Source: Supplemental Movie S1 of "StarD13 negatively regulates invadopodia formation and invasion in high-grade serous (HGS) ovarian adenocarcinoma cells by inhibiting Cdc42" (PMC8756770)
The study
The authors use cultured human ovarian adenocarcinoma cell lines to ask how StarD13, a GTPase-activating protein for Rho GTPases, and its possible targets RhoA and Cdc42 bear on cell movement, adhesion, protrusion and invasion.

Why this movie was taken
It belongs to the random 2D motility assays, in which RhoA itself was altered. Six panels: top row SKOV-3, bottom row Caov-3. Columns: Luciferase siRNA (control), RhoA siRNA (to deplete RhoA), and RhoA CA (cells transfected with a constitutively active RhoA construct). The images are phase contrast with a 20X objective, with no fluorescent marker; cells were kept at 37 °C and 5% CO2 on plastic plates. One image every 60 s for 120 min; the printed clock runs from 00:00:00 to 02:00:00 (h:min:s). No scale bar is visible. Some panels are black in the last frame, probably because those clips are shorter; this is not a cell behaviour.

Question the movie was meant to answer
Does lowering RhoA, or supplying a constitutively active form, change how these cells move and what shape they take, compared with control cells?

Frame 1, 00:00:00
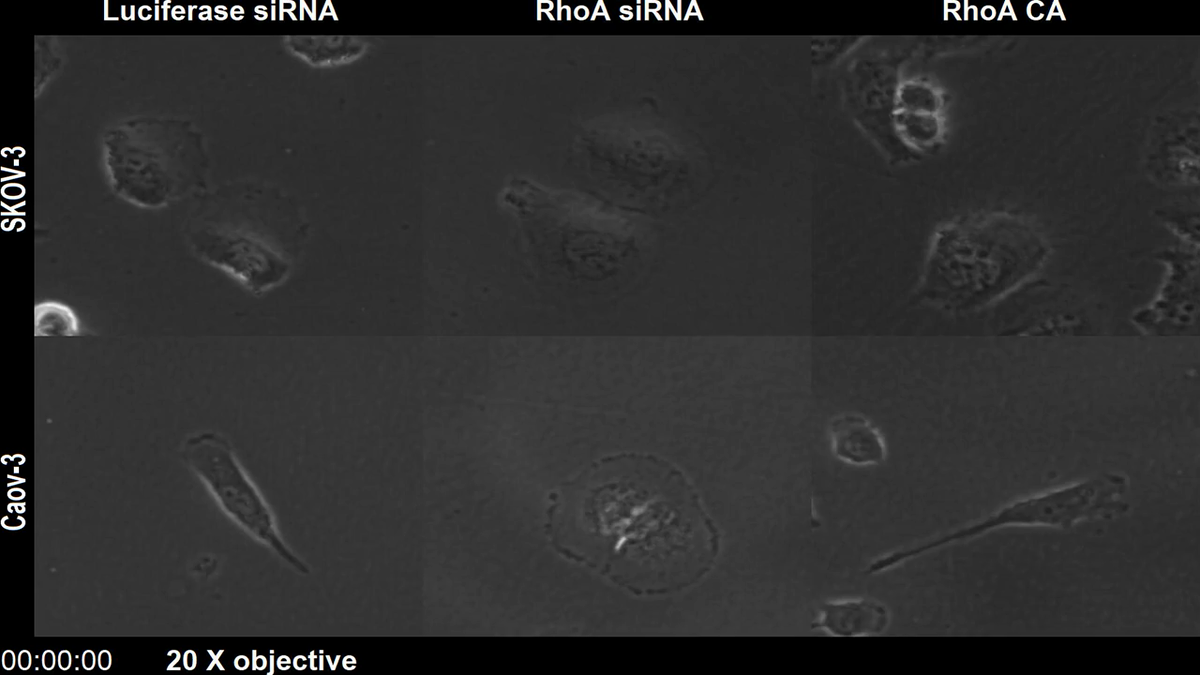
Crawling ovarian carcinoma cells push actin-rich lamellipodia forward, anchor them with integrin adhesions, then contract and release the rear. In other adherent cells, RhoA acts through ROCK and formins to drive myosin II contraction, stress fibres and adhesion maturation, and is also active at protruding edges. GAPs such as StarD13 switch it off, so the experiment asks whether movement suffers when RhoA is scarce or can no longer be turned off.

The control cells already look polarized: SKOV-3 cells spread a thin lamella to one side of a thick, phase-bright-edged body, and the Caov-3 cell has a broad front opposite a narrow tail, suggesting an axis of travel. The RhoA-depleted SKOV-3 cells lie flatter and fainter, while the depleted Caov-3 object is a disc with an irregular margin all round and no tail, as expected if weak contractility leaves spreading unopposed. However, a bright seam crosses its centre and a thin line runs on from it to the rim, so the disc may be two closely apposed cells, perhaps daughters, rather than one. With RhoA CA, one SKOV-3 cell is broad and angular beside a rounded pair that is probably dividing, and a Caov-3 cell trails a very long tail, perhaps from poor rear release. These are single snapshots of few cells, and unlabelled transfection cannot be confirmed; migration is still untested.

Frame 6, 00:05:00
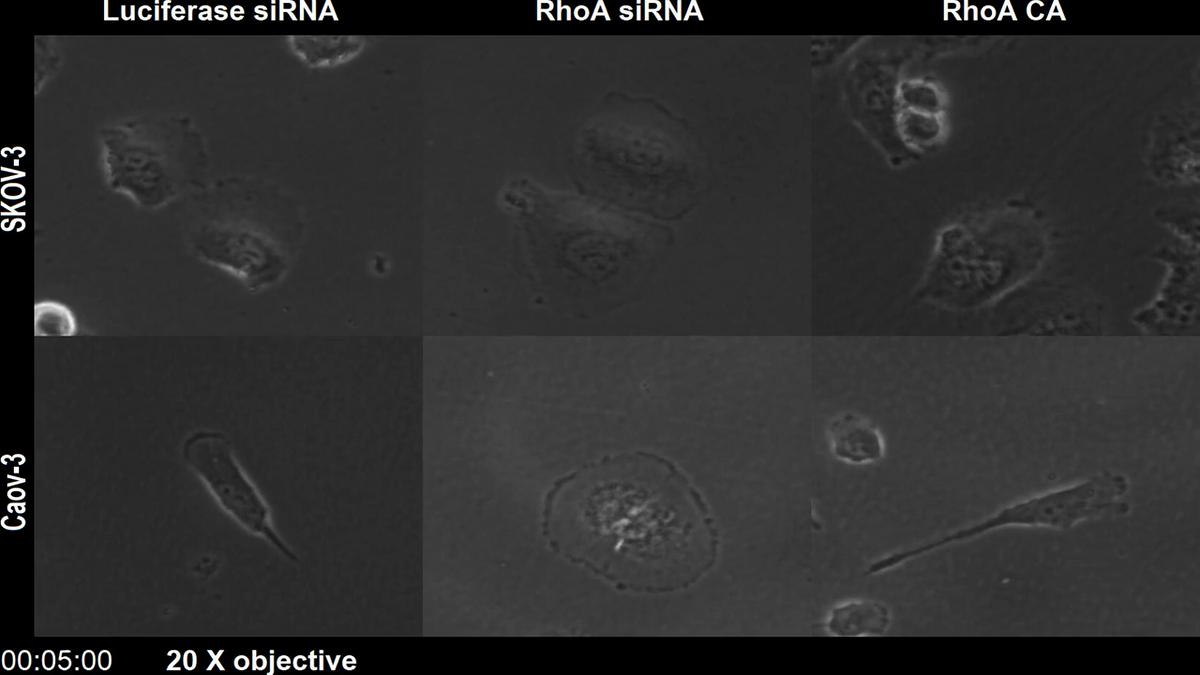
The control Caov-3 cell is pulling in its rear: its tail tip draws steadily toward the body while the broad front barely advances. Actomyosin tension, probably RhoA-ROCK driven, seems to be peeling adhesions from the tail, so retraction is outpacing protrusion for now. In the control SKOV-3 pair, the thick rear margins become more scalloped and shift slightly inward, which fits the same rear contraction.

The RhoA-depleted cells still protrude. The upper SKOV-3 cell spreads a thin, ruffled lamella around its free side, probably through Rac- or Cdc42-driven Arp2/3 actin assembly, although changing focus may make this edge clearer. The depleted Caov-3 disc smooths its rim and widens slightly on one side, without choosing a front.

With RhoA CA, the long Caov-3 tail stays anchored at its tip while the front hardly moves. The broad SKOV-3 cell does not travel, but from about 3 min it raises a short, thin ruffle on the margin nearer the rounded pair, a first local protrusion where the edge had only fine fibres. The pair remains joined. Five minutes is too short to compare speeds.

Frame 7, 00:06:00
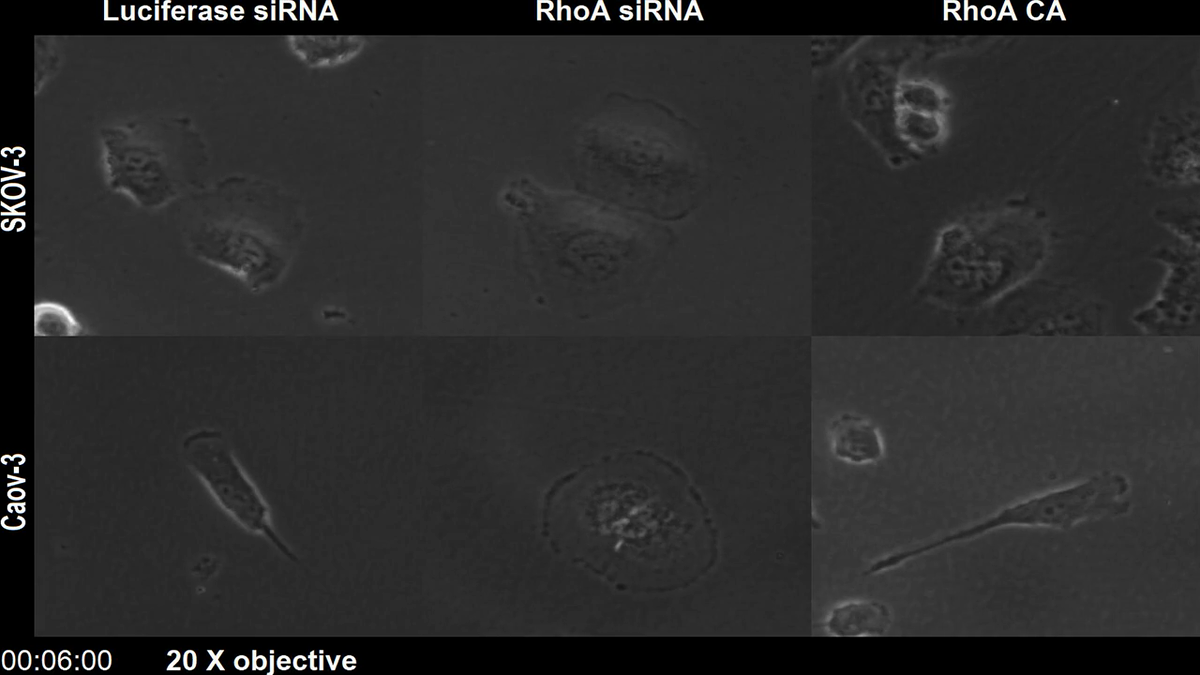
Over this one minute most cells hold their shape and position, but the control Caov-3 cell is still drawing in its tail, at about the same pace as over the previous five minutes. Its rear adhesions are therefore still yielding under tension.

The RhoA-depleted Caov-3 disc keeps the same outline, with its dark, beaded rim and granular centre in place; it looks fainter only because illumination dropped across its whole panel, so this is not thinning or further spreading. In other spread cells, edge actin turns over within about a minute, so a still rim probably reflects protrusion balanced by retrograde flow and small retractions rather than an idle cytoskeleton. No sector has gained enough advantage to become a front.

The RhoA CA Caov-3 tail remains anchored at its tip, and the rounded SKOV-3 pair remains joined. One minute says nothing yet about RhoA's effect on speed.

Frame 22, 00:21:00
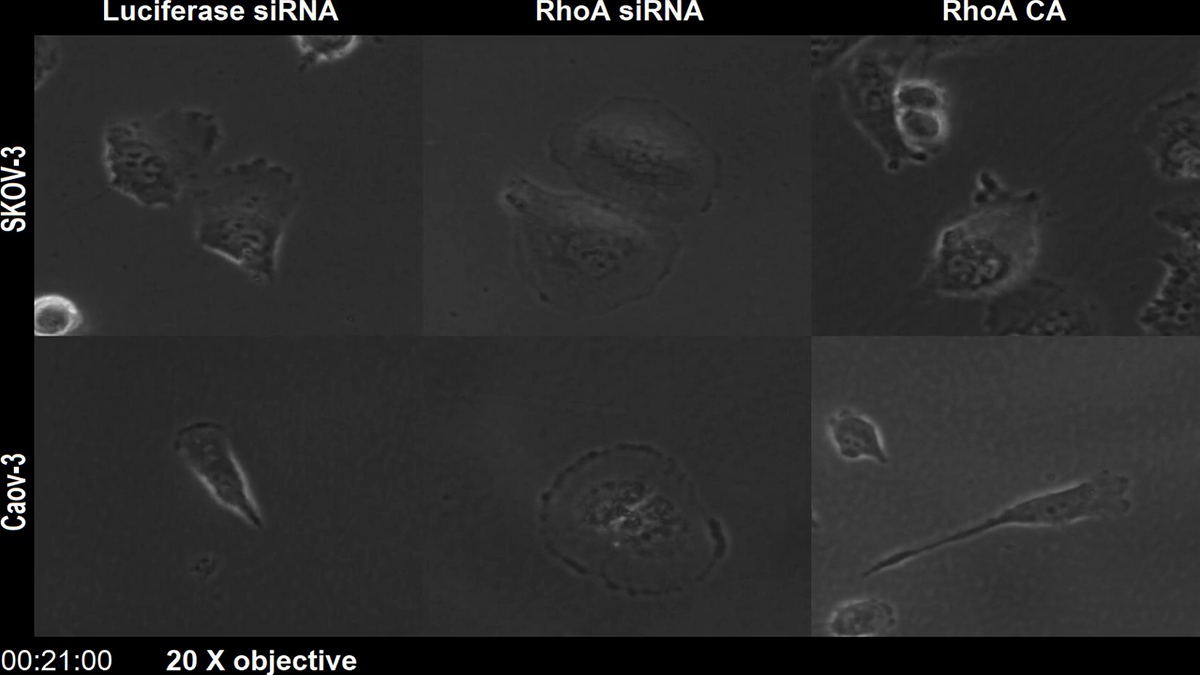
The control cells are now completing the retraction step of crawling. The Caov-3 tail holds until about 13 min, then slips in sharply within two to three minutes and creeps in, while the front gains only a little. This hold-then-slip timing suggests that contractile tension builds until rear adhesions yield. The lower control SKOV-3 cell advances its ruffled lamella as its rear narrows between taut, inward-curved edges, so protrusion and retraction are coupled.

Without normal RhoA, protrusion continues but spreads the cells: the upper SKOV-3 cell widens, and the Caov-3 disc thickens its rim on one side, probably a ruffle, without leaving its place. That fits weak contractility, though cell-cell contact may also restrain the SKOV-3 pair.

With RhoA CA, the broad SKOV-3 cell draws in one flank and becomes more compact, yet its small ruffle grows out from about 10 min on the margin nearer the rounded pair and folds back into thick knobs by 16-21 min. Actin assembly is probably outrunning adhesion there, so the sheet lifts instead of holding the plate: contraction and the start of a front coexist. The long Caov-3 tail stays anchored, so active RhoA alone does not guarantee rear release. A small Caov-3 neighbour also draws out a short tail.

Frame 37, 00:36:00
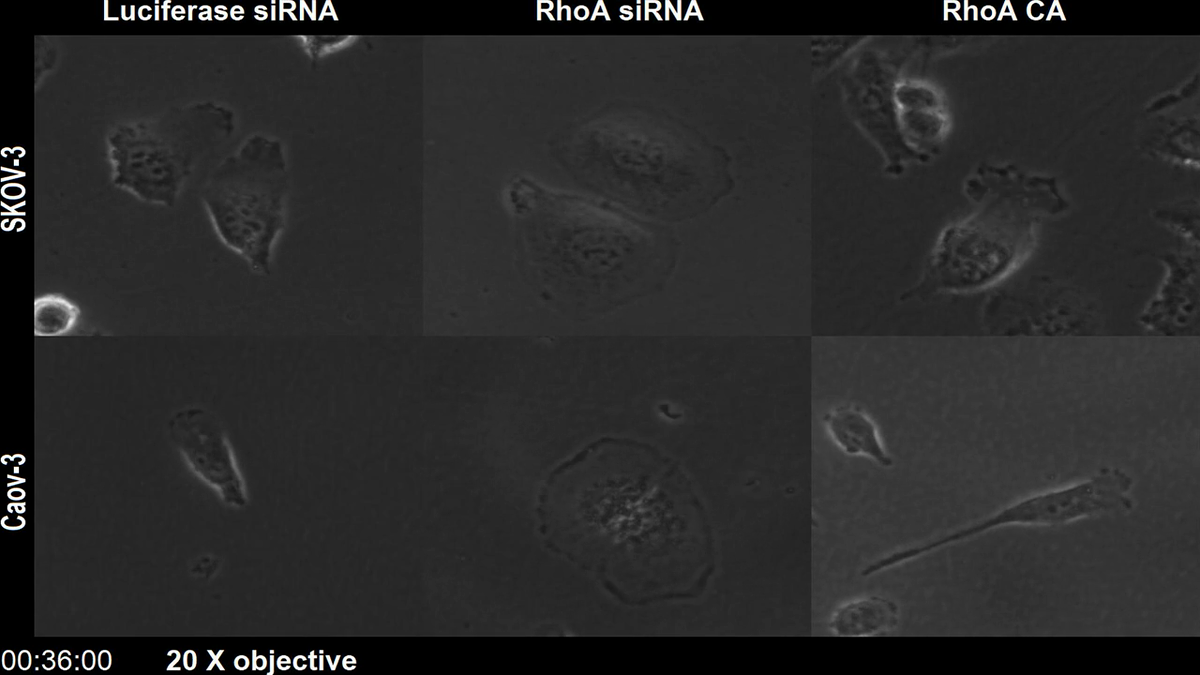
The control cells now couple front advance to rear withdrawal. The Caov-3 cell's pointed tail is drawn in until the rear is blunt, while its front gains less ground, so the cell shortens as it moves; adhesions there are probably yielding gradually rather than in one slip. The lower SKOV-3 cell extends its lamella and narrows, and its neighbour stretches a lamella sideways.

The RhoA-depleted Caov-3 disc loses its thick rim patch within about three minutes, draws that side inward, then pushes out a lobe on an adjacent side. Protrusion and local retraction persist, but no sector stays dominant. The upper SKOV-3 cell does favour its free side, so depletion has not abolished polarity.

With RhoA CA, the compact SKOV-3 cell converts its knobby ruffle into a front: the knobs flatten into one continuous edge by about 29 min and spread into a ruffled fan opposite a tapering rear. This is polarization, probably with local Rac-driven actin assembly now held by new adhesions, although the cell body has hardly moved yet. The long Caov-3 tail still holds.

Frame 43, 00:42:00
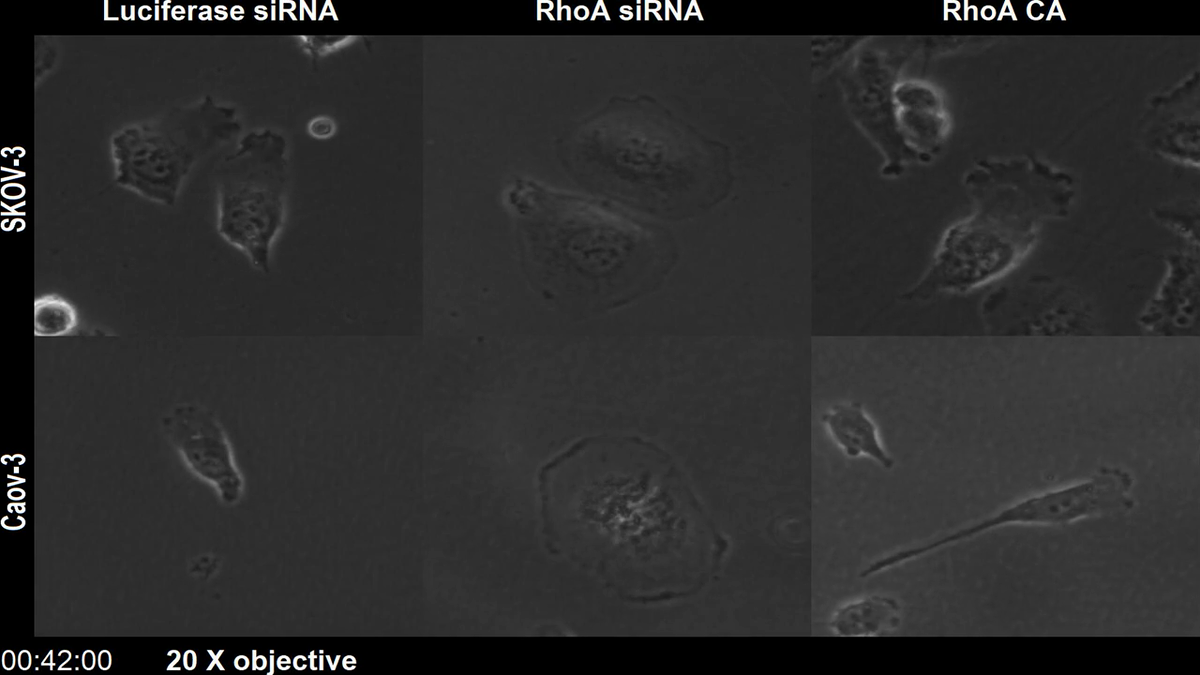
Protrusion in the RhoA-depleted Caov-3 disc is now moving around its rim instead of settling into a front. The thick ruffle on the recently extended lobe breaks in two: one part stays at the lobe's end, while the other shifts along the side over a few minutes and becomes a small outward point. The opposite rim also thickens, yet the granular centre stays put. Actin assembly is probably relocating sideways between competing sites, with too little contractility to make one side a rear. The upper depleted SKOV-3 cell likewise extends its free upper margin while the ruffled end smooths.

The lower control SKOV-3 cell draws in its flank while its front holds, and the control Caov-3 cell rounds its rear and creeps forward slightly.

With RhoA CA, the SKOV-3 fan widens and advances while its rear tip barely moves, strengthening the repolarization reading. The long Caov-3 tail remains anchored, so front and rear are uncoupled there.

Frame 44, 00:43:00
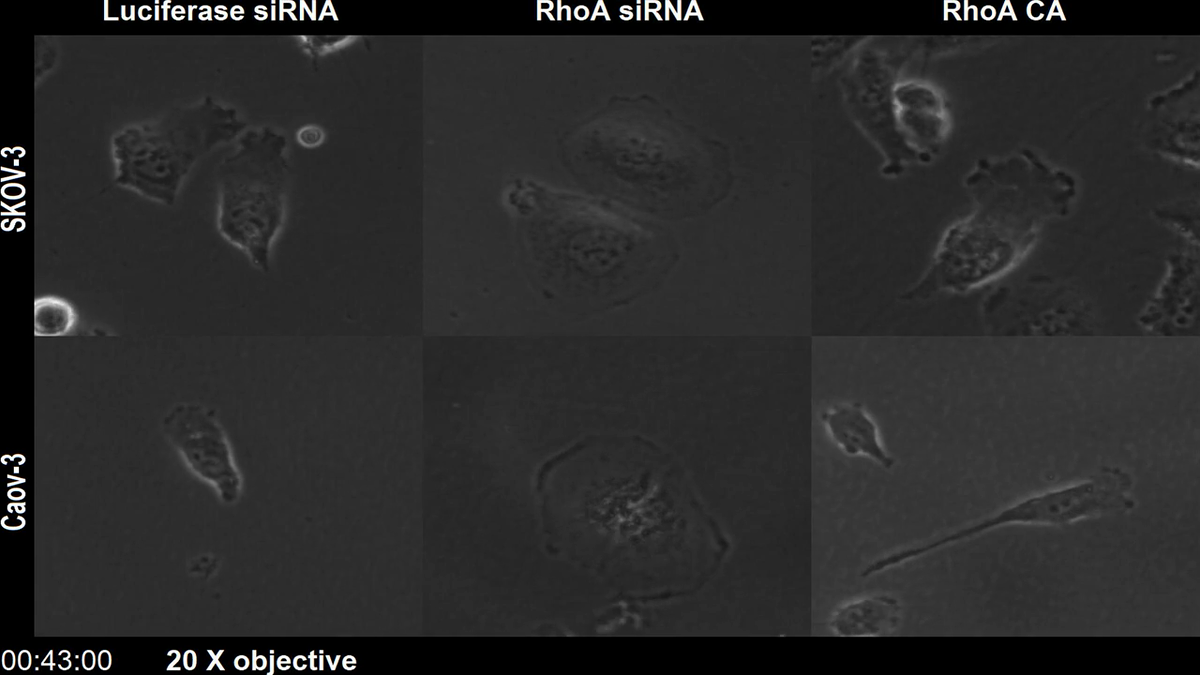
The RhoA-depleted Caov-3 disc keeps shifting actin assembly around its rim without committing to a front. The small outward point on its flank spreads within this minute into a thick strip running up the adjoining edge, while the opposite shoulder thickens and edges slightly outward. Two sites on opposite sides are therefore active at once, and the granular centre does not move. In a single cell this would mean competing protrusions, probably driven by Rac or Cdc42, with no contractile rear to favour one of them; if the seam across the centre separates two cells, each may simply be protruding away from the other. The bright material newly touching the lower rim appears too abruptly to be read as cell protrusion and is probably drifting debris.

With RhoA CA, the SKOV-3 fan pushes its ruffled edge a little farther while its tapered rear stays put, so the cell is still lengthening rather than translocating. The long Caov-3 tail remains anchored. The control cells barely change.

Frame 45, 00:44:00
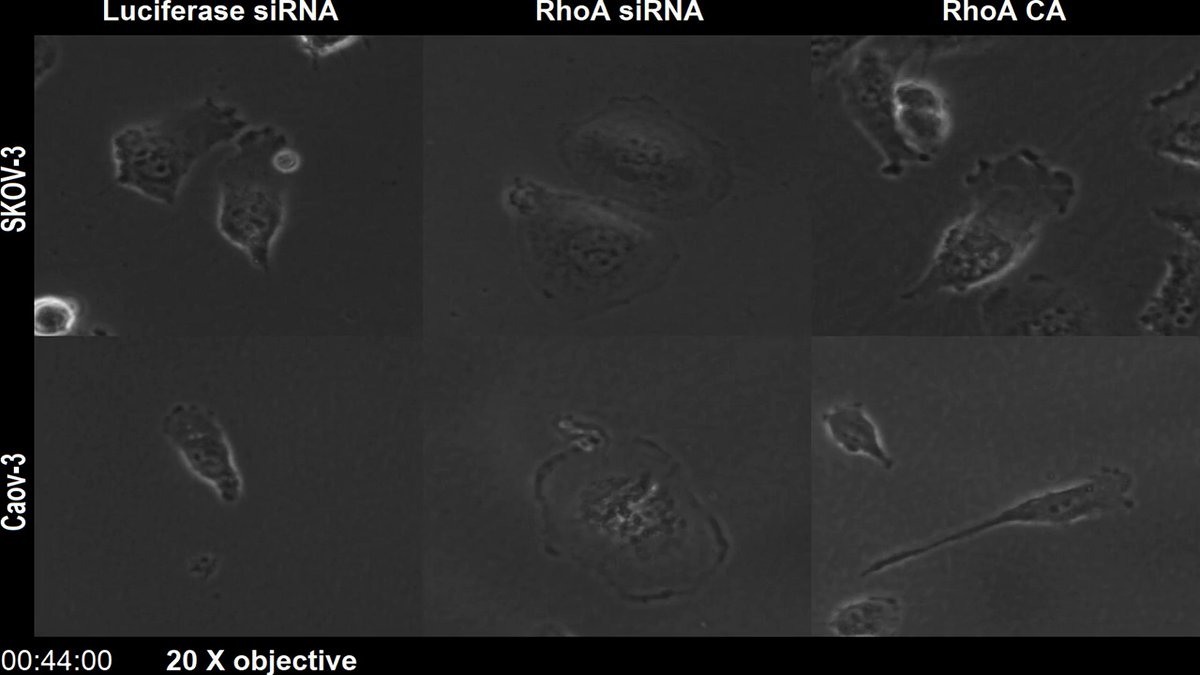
The RhoA-depleted Caov-3 disc stays in place and keeps several protrusive sites active at once. Its rim is still thickened on one shoulder, along the opposite flank and at the lower margin, and a new thin strip marks the upper edge across from that shoulder, while the granular centre stays put. The flank's outward point looks slightly blunter, perhaps as its actin-rich edge spreads sideways, but this is barely more than the minute-to-minute flicker. No sector has become a front or a rear.

The bright, folded material leaves the lower rim, and similar material, perhaps the same piece, lies against the upper one within this minute. Several pieces have drifted past in recent minutes, and the rim beneath is undisturbed, so this is debris rather than a new ruffle or bleb.

The control cells, the RhoA CA SKOV-3 fan and the anchored Caov-3 tail essentially hold their shape. The round body now over the control SKOV-3 lamella has probably floated there, and the cell shows no response to it yet.

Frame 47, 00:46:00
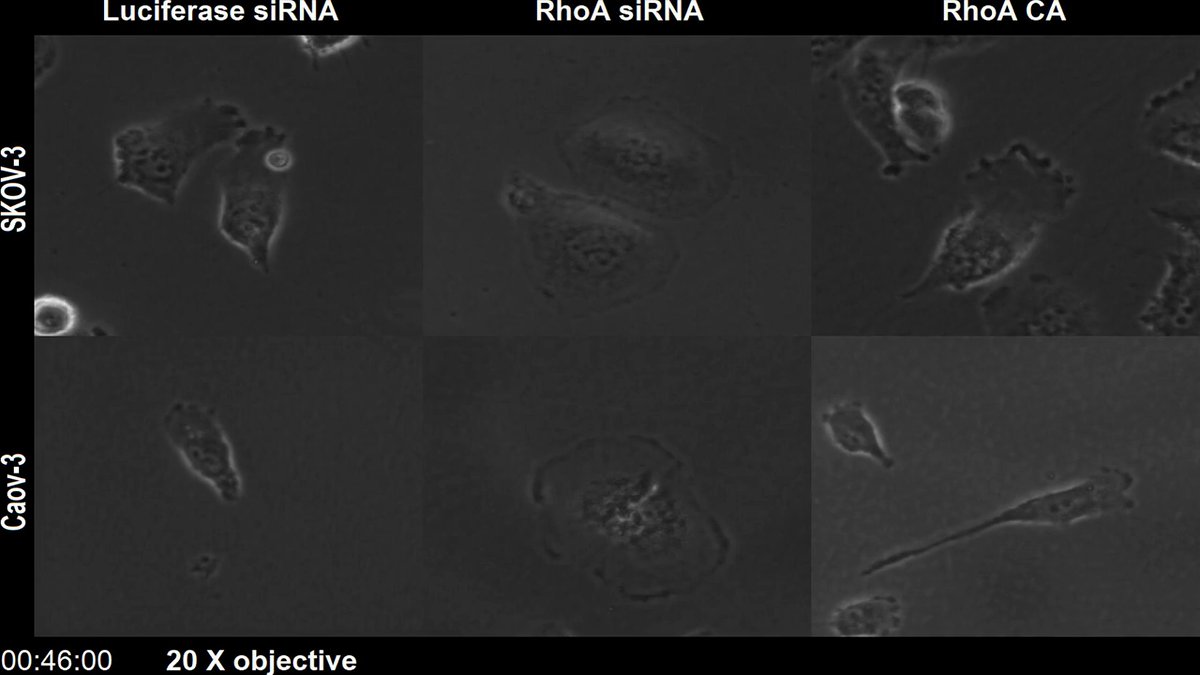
The RhoA-depleted Caov-3 cell is still holding its ground, with protrusion shared around its rim. The drifting debris has gone within a minute, and the margin it covered is a continuous thin edge with no dent or new ruffle, so the contact left no visible mark on the cell. Thickened edge remains on the shoulder, along the opposite flank and at the lower margin, and the granular centre does not move. The flank's outward point softens into a smoother curve, probably as local actin assembly fades or spreads sideways, but the change is small.

With RhoA CA, the SKOV-3 fan's leading edge becomes more scalloped, its thick ruffle breaking into small dark knobs while the rear tip stays put. Protrusion there is probably splitting into short, local bouts of extension and folding, rather than failing as a whole. The long Caov-3 tail stays anchored, and the control cells hold their shape, so two minutes adds nothing on relative speed.

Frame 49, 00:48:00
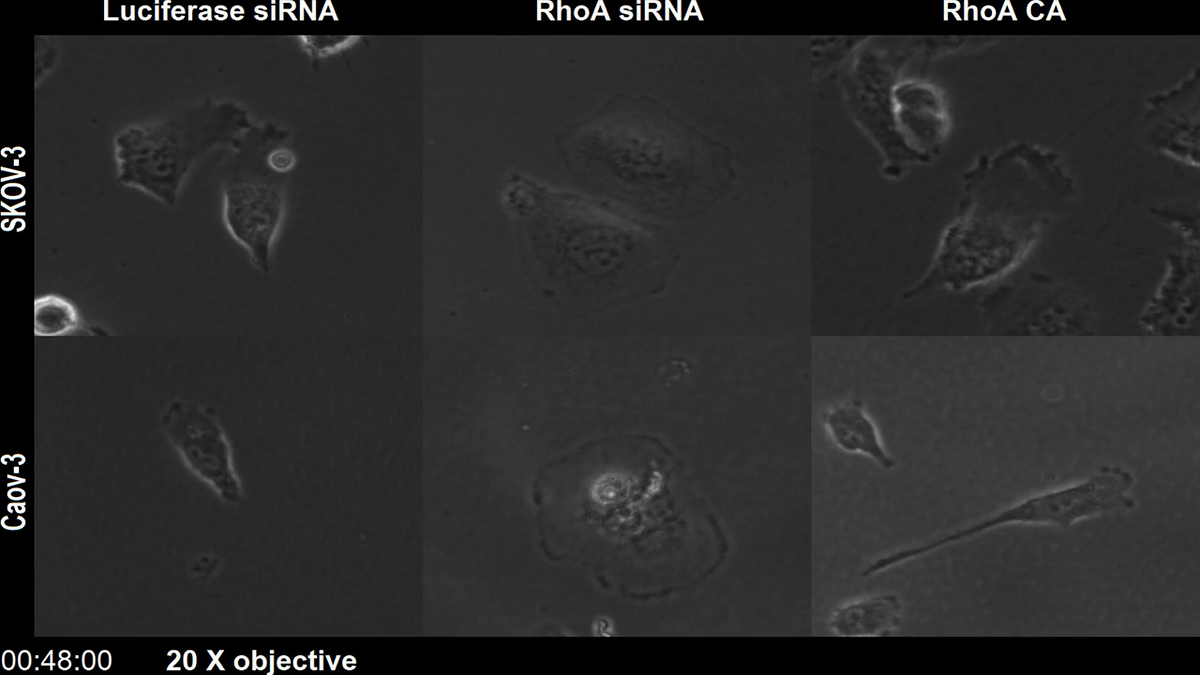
The RhoA-depleted Caov-3 cell continues to redistribute its edge activity without moving. Along the lower flank, a small point beside the notch becomes a short, thick strip, and the thickening at the upper shoulder shrinks while the edge below it stays marked. Actin assembly or folding is probably shifting between nearby sites, still with no dominant front, though these changes are small.

The bright round body over the cell's centre appears within the last minute, after similar loose material touched the lower and side margins. The cell stays flat, with its rim attached all round, so this is better read as debris or a detached cell fragment overhead than as a bleb, a vacuole or mitotic rounding.

The lower control SKOV-3 cell draws one flank slightly inward into a smoother curve above its pointed rear, consistent with continued actomyosin tension. With RhoA CA, the SKOV-3 fan keeps its scalloped edge and the Caov-3 tail remains anchored, so neither cell visibly translocates.

